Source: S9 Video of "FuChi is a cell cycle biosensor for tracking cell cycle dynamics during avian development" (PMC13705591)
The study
The authors made a transgenic chicken line (FuChi) carrying a fluorescent cell cycle reporter, H1.0-Fucci(CA)2, and use it to follow cell cycle phases in living and fixed embryos.

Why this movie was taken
To follow reporter signal in individual cells in vivo from the onset of development after egg laying. It is a cutout (about 330 µm wide) of the epiblast surface from a light sheet recording of a whole untreated FuChi embryo; the cutout moves with the tissue. The caption says embryonic area; a companion movie shows extraembryonic tissue (six boxes are visible at the start, whereas the paper lists four embryonic tracks, so the region is slightly unsure). Grey: fluorescent nuclei; channel not stated. Circles: automatic detection of mVenus-hGMNN (green) or mCherry-hCDT1 (magenta). mVenus alone reports S phase, mCherry alone G1, both late S/G2/M. The meaning of white circles is not stated. Blue squares: manually tracked cells. Single panel, 80 frames, 10 min apart, clock 0 to 790 min. Scale bar 50 µm.

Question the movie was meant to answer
How does the cell cycle reporter signal change over time in individual cells and across this region?

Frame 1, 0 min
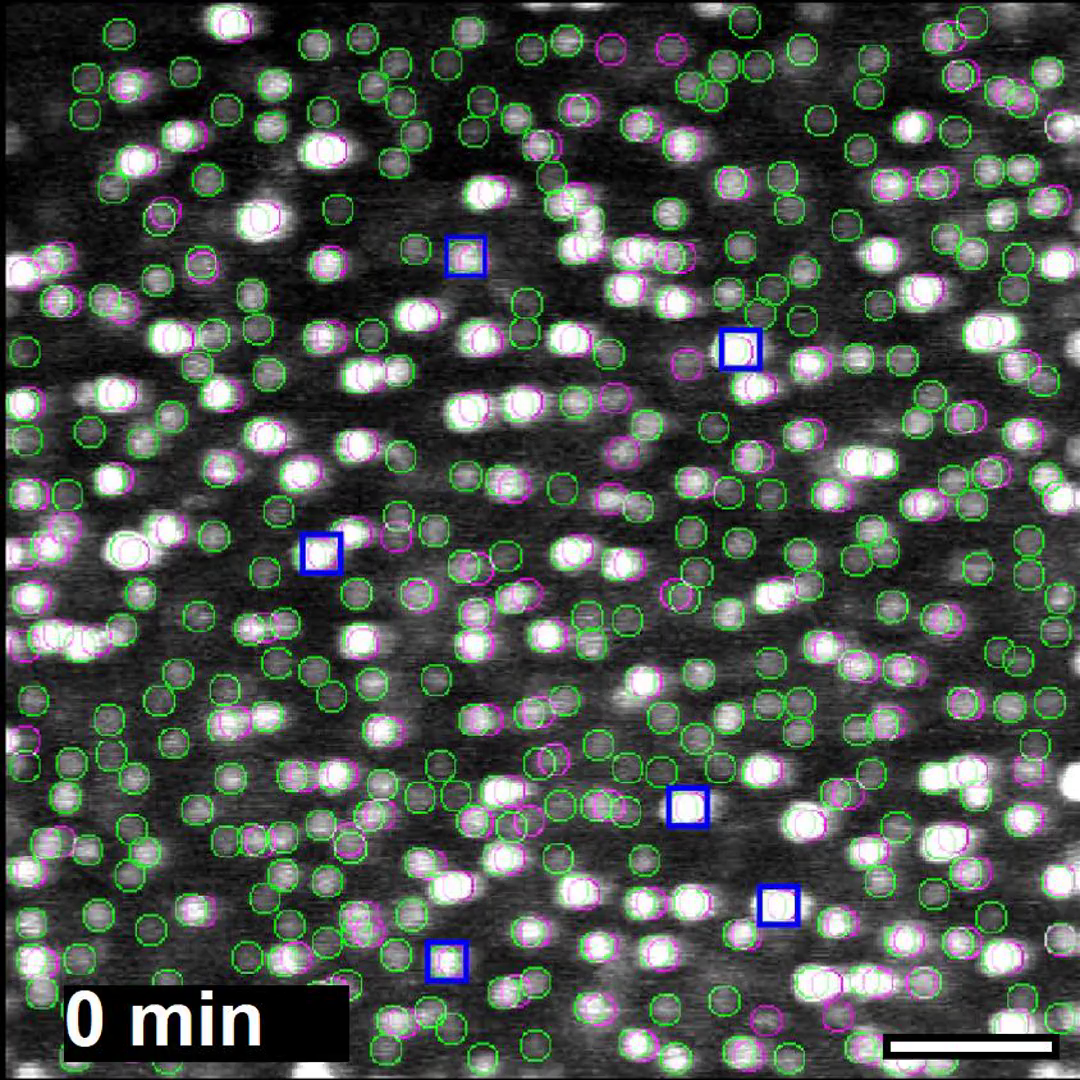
The chick blastoderm is restarting development after cooling in the egg. This field probably lies in its extraembryonic epithelium rather than the tissue that will build the embryo: although captioned embryonic, it matches the box near the blastoderm rim in the study's own position movie. Each FuChi cell carries two cell cycle reporters read by opposing ubiquitin ligases. CUL4-DDB1 destroys mCherry-hCDT1 during S phase, so mCherry returns in late S/G2 and persists through mitosis into G1. APC/C-Cdh1 destroys mVenus-hGMNN from mitotic exit through G1, so mVenus builds up from S-phase entry until division. A cycling cell should therefore pass from mCherry alone, to mVenus alone, to both, then lose mVenus as it divides. Tracking tests whether individual cells do this, and whether neighbours do so together.

At 0 min the cells are intermingled and not in one phase. Many dim nuclei carry mVenus alone (S), while most bright nuclei, including most tracked ones, carry both detections (late S/G2/M), if the slightly offset circles mark the same nucleus. Only scattered cells show mCherry alone, so few are in G1. The scarcity of G1 could reflect a short G1 or cells held in G2 by cooling: chick blastoderms stored at 12 °C arrest at G2/M with raised WEE1 (PMC9033001). One frame cannot distinguish these.

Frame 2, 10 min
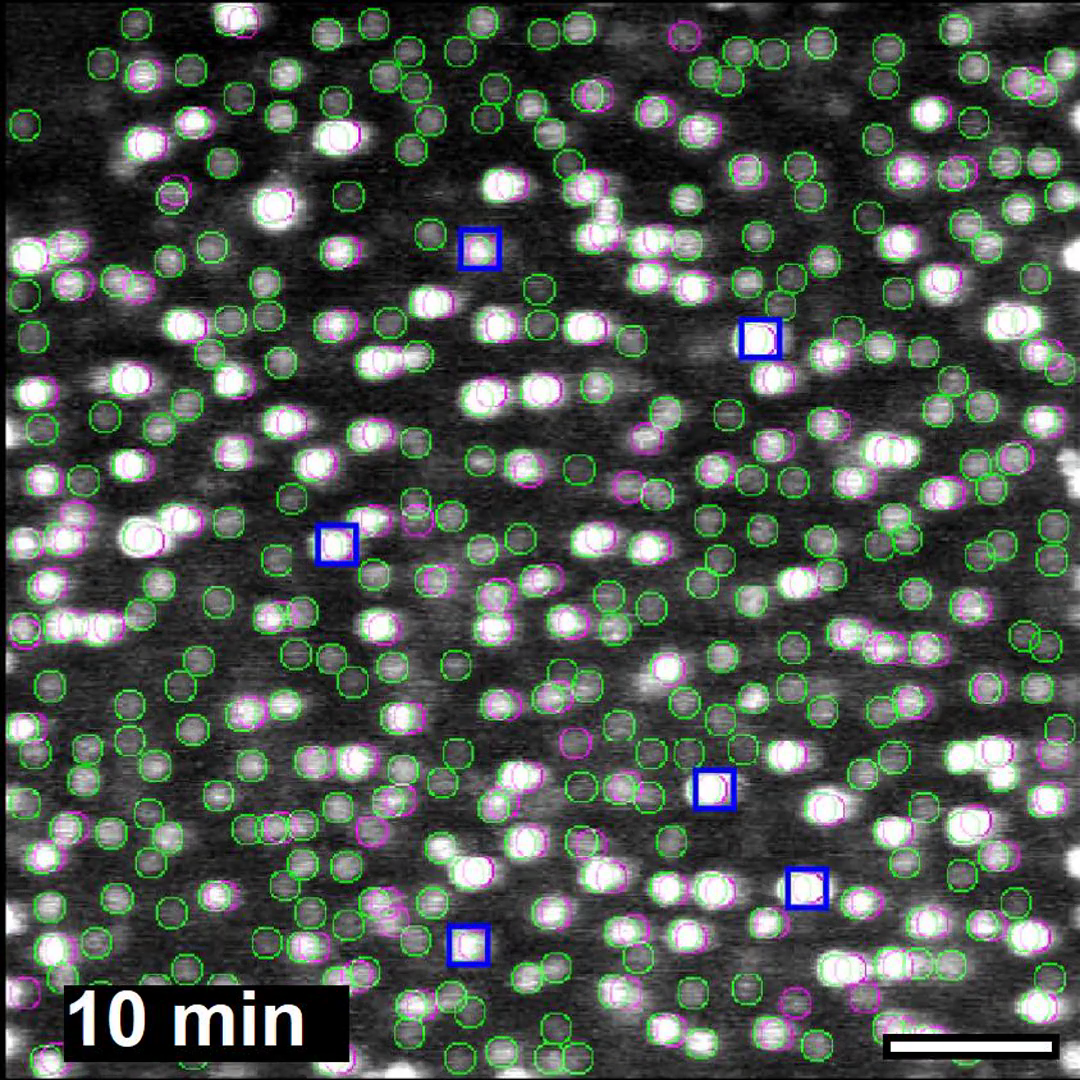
The epiblast shows no visible division over these 10 min. All six tracked nuclei remain single and none goes dark, so none shows the collapse of mVenus expected when APC/C-Cdh1 switches on at mitotic exit. The bright late S/G2/M cells also keep both detections. That fits a phase lasting much longer than 10 min, but it cannot yet separate normal G2 progress from a cooling-related hold.

The change is at the weak end of mCherry. Several dim nuclei that had both detections, or an mCherry detection just beside them, now carry mVenus alone. CUL4-DDB1 could be clearing the last mCherry-hCDT1 as these cells begin S phase, which would make some of the earlier double detections G1/S cells rather than G2. Faint signal crossing the detection threshold could do the same, so I would not count these as transitions unless the loss persists.

Neighbours keep their arrangement while the sheet shifts together by roughly 5–10 µm, with no sign of cells exchanging places.

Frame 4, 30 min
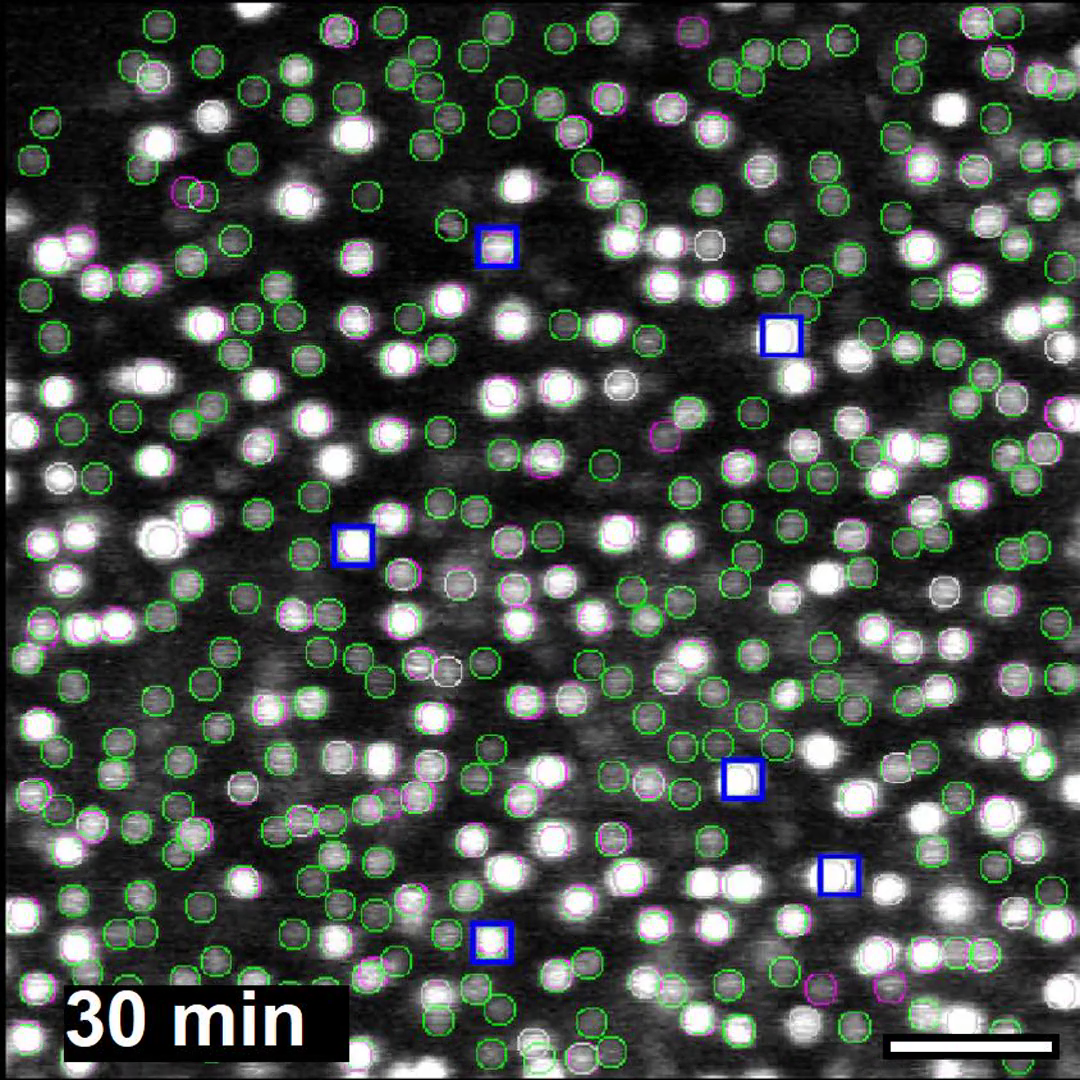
Most epiblast cells hold their cell cycle phase over these 20 min: all six tracked nuclei stay single, with no doubling or collapse of mVenus, so late S/G2/M is outlasting the first half hour.

One bright cell near the lower-right tracked pair becomes wider and hazier between 10 and 30 min while its neighbours stay sharp. Geminin spreading through the cell after nuclear envelope breakdown could do this, but its nucleus keeps a bright core, so movement out of focus is likelier. A second cell just below that pair, which carried both detections at 10 min, is paler and undetected by 30, and is the better candidate for mitosis; two daughters would decide it.

The two detections now nearly coincide in many nuclei. This supports one cell carrying both reporters, and the white circles are probably exact overlaps.

Several dim nuclei that had mVenus alone now have white circles. They could be regaining mCherry at the end of S phase, but with losses earlier and gains now, weak mCherry crossing threshold is likelier, which weakens my earlier G1/S reading.

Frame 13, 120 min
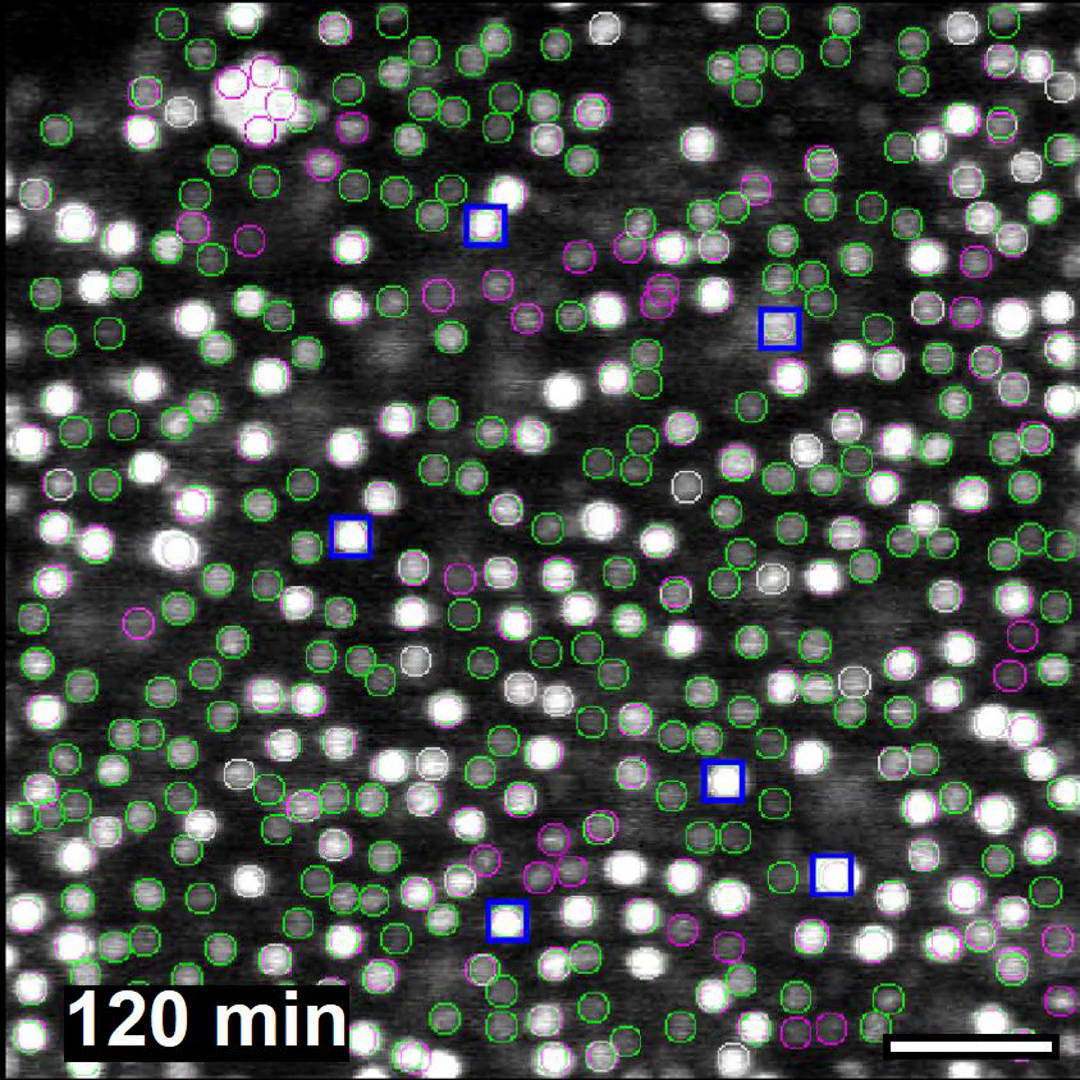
Some epiblast cells are now completing mitosis and entering G1. mCherry-only nuclei have risen from about a dozen at 30 min to more than forty, many in close pairs. Left of the upper-right tracked cell, a bright nucleus carrying both reporters is replaced by a dim mCherry-only pair, probably its daughters, consistent with APC/C-Cdh1 destroying mVenus-hGMNN while mCherry-hCDT1 survives. Another stays bright until about 90 min, dims, and carries mCherry alone by 120, so the loss takes only 20–30 min after a long bright phase. Others give way to broad haze, probably geminin spreading after nuclear envelope breakdown.

The exit is not synchronous: all six tracked cells remain single, but the upper-right one, still fully bright at 110 min, fades at 120, perhaps entering mitosis. G1 scarcity was therefore not lasting, although release from a cooling-related hold remains unproven. The dimness of mCherry-only nuclei favours mVenus as the nuclear channel.

The saturated clump drifts independently of the sheet, so its mCherry detections should not count as G1 cells.

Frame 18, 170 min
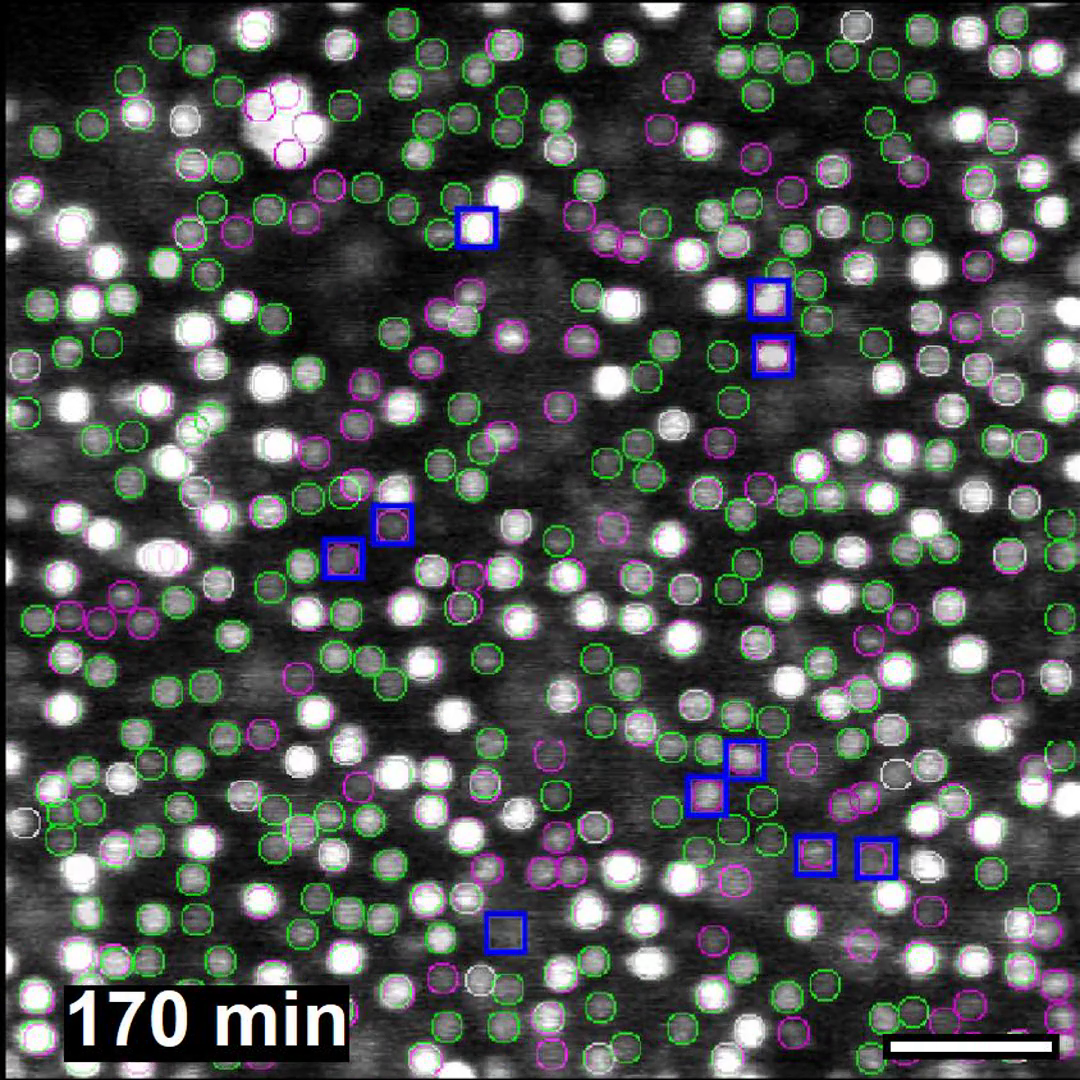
Mitosis now runs through the tracked epiblast cells. Four of the six have divided by 170 min, a fifth (lowest) has just gone dim and is probably in mitosis, and only the upper-left one remains bright with both reporters. Each bright nucleus fades within about 10–20 min, stays dim, and appears as two daughters about 18–21 µm apart some 20–30 min after the fading begins. Because the fading precedes separation, it most likely marks reporters spreading through the cell at nuclear envelope breakdown. I earlier credited such a fast loss to APC/C destroying mVenus, which probably comes later.

Daughter nuclei then carry mCherry, as expected in G1, and the upper-right pair brightens strongly between 150 and 170 min, as re-formed nuclei reimport and accumulate reporter. That weakens my view that the nuclear channel is mVenus alone; a channel including mCherry fits better.

mCherry-only nuclei keep increasing, often in pairs and small clusters, so this looks like a loose wave of division. Release from a cooling hold remains a guess.

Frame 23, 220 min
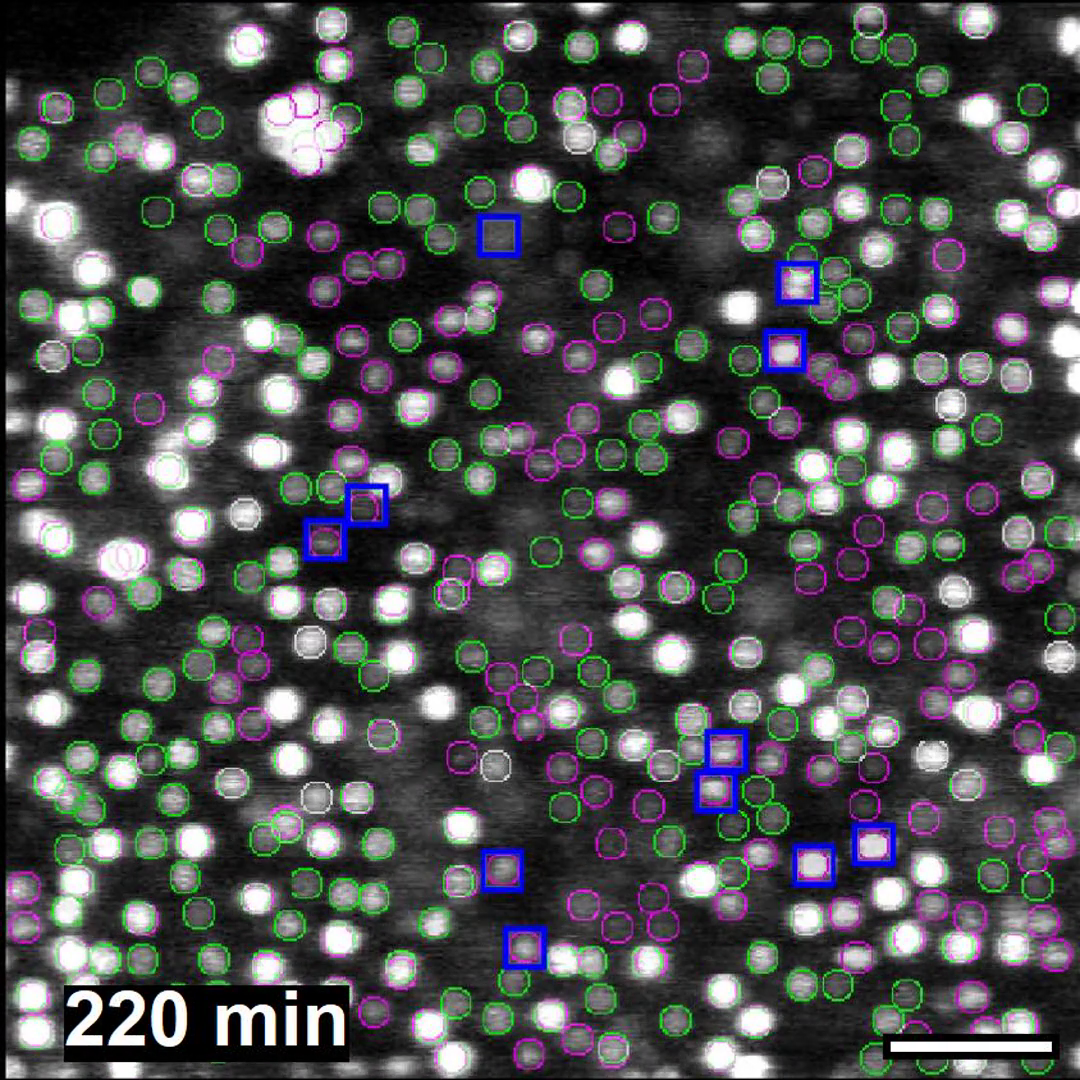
The last two tracked cells have now reached mitosis, and early daughters are rebuilding reporter as they enter G1. The lowest cell, dim at 170 min, is two dim daughters about 13 µm apart at 180; by 220 they are about 25 µm apart and carry mCherry, so sisters can keep separating after division. The upper-left cell stays bright through 200 min and is dim and single by 210–220, probably in mitosis after more than three hours with both reporters.

Recovery differs between families and within one: the lower-right sisters go from dim to very bright in about 30 min, while in the left pair one sister reaches moderate brightness by 200 min and the other stays faint, before both decline by 220. Sisters therefore often, but not always, resemble each other in reporter level, even when they change together. The left pair's fading could be CUL4-DDB1 removing hCDT1 at S entry, but without mVenus appearing it could equally be depth.

mCherry-only nuclei multiply further, particularly centrally and on the right, while many cells on the left keep both reporters; the division wave is therefore uneven across the sheet.

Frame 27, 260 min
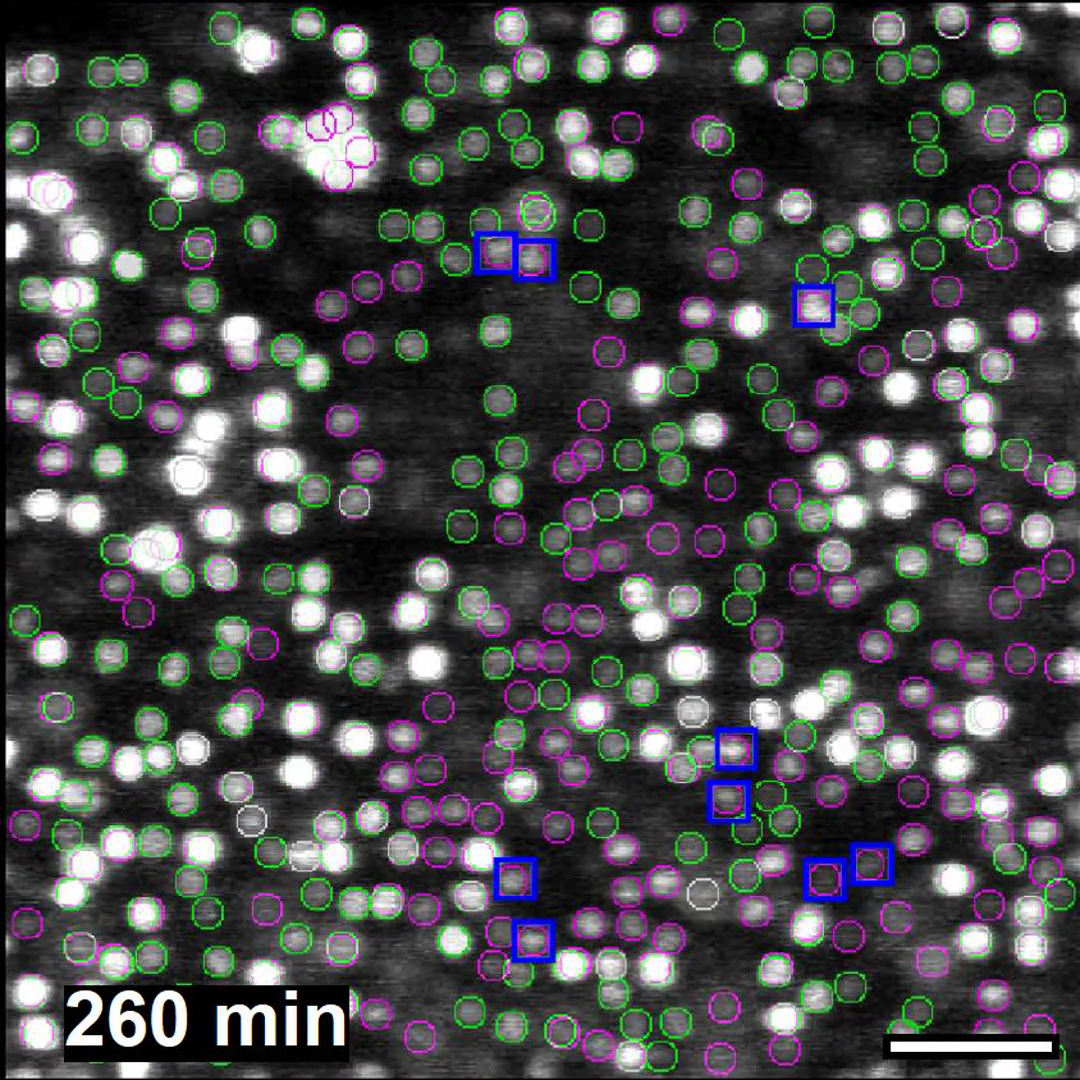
The earliest tracked daughters are now losing mCherry-hCDT1, as expected when CUL4-DDB1 becomes active at S-phase entry. The left sisters fade together and are undetectable by 240 min, after which their tracks stop. The lower-right sisters stay bright at first, then dim together by 260. In the upper-right family, one sister dims from 240 and is lost by 250 while the other remains bright, so sisters need not switch together. Neighbours stay bright throughout, and the same decline in three families makes S entry likelier than the loss of focus I considered for the left pair. If so, G1 lasts only about 80–110 min in these first cells. No mVenus has yet appeared in them; geminin may still be below detection, so S entry remains inferred.

The upper-left cell divides by 230 min, and both daughters carry mCherry by 240–250 and brighten by 260, so G1 entry and apparent exit now overlap across the sheet. New mCherry-only clusters also form left of centre as the division wave continues.

